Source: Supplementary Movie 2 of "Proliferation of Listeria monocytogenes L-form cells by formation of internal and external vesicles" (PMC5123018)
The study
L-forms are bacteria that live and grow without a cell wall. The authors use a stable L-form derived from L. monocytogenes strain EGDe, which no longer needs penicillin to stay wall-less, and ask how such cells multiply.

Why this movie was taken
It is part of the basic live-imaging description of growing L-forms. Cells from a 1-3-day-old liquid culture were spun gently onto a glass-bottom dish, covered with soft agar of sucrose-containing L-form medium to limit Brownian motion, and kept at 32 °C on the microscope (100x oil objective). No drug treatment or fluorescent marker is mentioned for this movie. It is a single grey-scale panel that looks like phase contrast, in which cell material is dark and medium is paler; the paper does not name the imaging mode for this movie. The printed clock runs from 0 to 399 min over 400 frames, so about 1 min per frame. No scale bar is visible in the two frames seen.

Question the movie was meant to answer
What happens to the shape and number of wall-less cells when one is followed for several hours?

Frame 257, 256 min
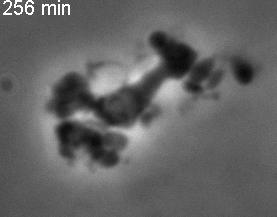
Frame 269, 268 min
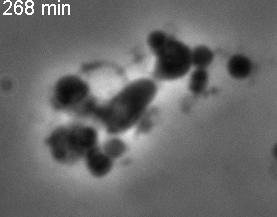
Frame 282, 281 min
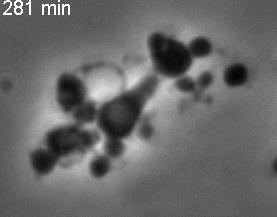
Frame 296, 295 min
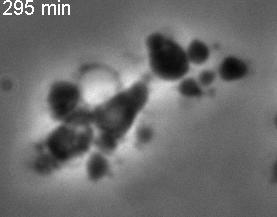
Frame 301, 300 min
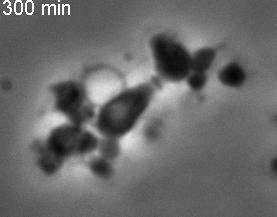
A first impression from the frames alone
Touching beads of similar size keep different cytoplasmic density for a long time. Seen: the bead that leaves the parent at about 254 min is grey, and it lies against a neighbouring dark bead of broadly similar width. The grey/dark difference is still visible at 268, 281, 307, 320 and 342 min, while both keep touching other bodies. The parent's other late products (the bead at 299 min and the neck lobe at 335 min) are also grey like the parent, while the upper lobe and its neighbours stay dark. Inference: each bead seems to inherit the density of its source and keep it. Two lobes joined by an open tube should mix soluble cytoplasm within seconds to minutes, so stable unequal density would mark a sealed or impermeable neck better than a visible gap, which often reverses here. Bead height, flattening and focus also affect darkness, so density is not proven.

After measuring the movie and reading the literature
Grey and dark touching beads do not prove sealing
In one pair of touching blobs of a wall-less bacterium, one looked paler than the other in 98 of 99 frames, but it was slightly smaller and had been dark minutes before, and one dividing cell in a sister movie showed a similar split while its two halves still looked joined, so shade alone does not show that blobs are sealed or inherit different cytoplasm.

The tests that would decide this, bead height or dry mass and bleaching of this very pair, cannot be run on the files. What follows is what can be seen, and a cause inferred from it.

A wall-less Listeria cell breaks into touching beads. The first reader saw a grey bead beside a dark one and argued that a lasting difference in shade marks a sealed neck. In the one pair measured, the grey bead is paler in 98 of 99 frames from 257 to 355, with core values of 63 and 36. That part is real.

The rest needs correcting. The grey bead is 8% to 16% smaller. A bead in the same place already stood apart from the parent at frames 196-238, then lay against it and came away at about 254. It was not grey then: it read 24-35 at frames 253-256 and 80 at 257 (images). Over 13 frames of 240-256 it was on average darker than its neighbour, though in 196-238 it was on average paler. The parent itself has a pale middle and a dark rim, so a shared grey shade says little.

Movie 1A offers one useful comparison, in one dividing cell. While a dark neck joins the lobes, the mother lobe narrows and pales and the bud widens and darkens; the split lasts about 40 min before the break. Unequal shade can therefore arise with the neck apparently open. That it was open is judged by eye; it was not bleached.

Some measurements go against a thickness reading. The mother lobe kept paling, from 21 to 36-40, at constant width. After the break the bud darkened from 17 to 4-8 and the contrast grew without a matching change in width. The main pair also differs more in shade than its sizes predict. Flattening and focus could explain this, and so could a true density difference. I put thickness and related optics at about 65%.

The paper shows these shades in Figure 1a and 1b without comment, and tests exchange by bleaching: connected cells can exchange GFP in tens of seconds, while a control cell keeps its signal. An earlier paper reports low phase contrast in freshly released Listeria daughter vesicles, rising soon after. What remains new is a description of one pair. The difference in shade is real; its use as a marker of density or sealing is not supported, and I score it low.

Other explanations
1. Inherited or kept density difference across a sealed contact: about 18%. For: sign held in 98 of 99 frames and on average in 196-238; contrast grew after separation in Movie 1A. Against: order reversed on average in 240-256, and one-minute step at 257; unequal shade also occurs across an apparently open neck. The two beads were never shown to have been joined, so their difference says little about necks.
2. Sudden loss of cytoplasm by the grey bead at frame 256-257: about 10%. For: abrupt and mostly lasting step. Against: no collapse seen; core returns to about 45-50 at times (a check plot). Not separable from flattening.
3. Focus, halo or overlap as the sole cause: about 7%. For: frame-to-frame swings of 7.5-9 units and common paling of two bodies at frame 111 of Movie 1A. Against: a sign kept for 99 frames in neighbours sharing one field, and a sharp-looking edge of the grey bead.

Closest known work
Nearest: PMC5123018 (source, opened): same cells; exchange between connected L-forms tested by GFP bleaching. It does not use phase shade of touching beads.
PMC3368840 (opened, passages): freshly released Listeria L-form daughter vesicles typically show low phase contrast and weak GFP, which increases shortly thereafter. Same: offspring of low phase contrast. Differs: internal vesicles; the low state is brief.
PMC10963365 (opened, passages): in Gram-positive proxy-protocells cytoplasm moves gradually to daughter cells and the parent is depleted. Differs: other organism, no touching beads or sealed necks.
Six title-and-abstract searches found no paper on lasting shade differences between touching L-form beads. What is left as new is only the description of one such pair.

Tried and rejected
Blob centres were pushed outward where bodies touch and were replaced by two-disc fits with overlays; some fits still fail (e.g. 295-299) and radii hit an 11 px cap. Correlation of darkness with radius within a bead was not used: in the fits depth and radius are coupled (0.51 dark, 0.38 grey), and the half-maximum version (-0.28, -0.35) is confounded in the same way. Hand-placed centres may err by about 2 px. An earlier single depth ratio of 0.83 for Movie 1A was a favourable frame and is replaced by the full range. Shading within the parent at frames 58-88 was viewed, not measured. After frame 356 the beads overlap other bodies.

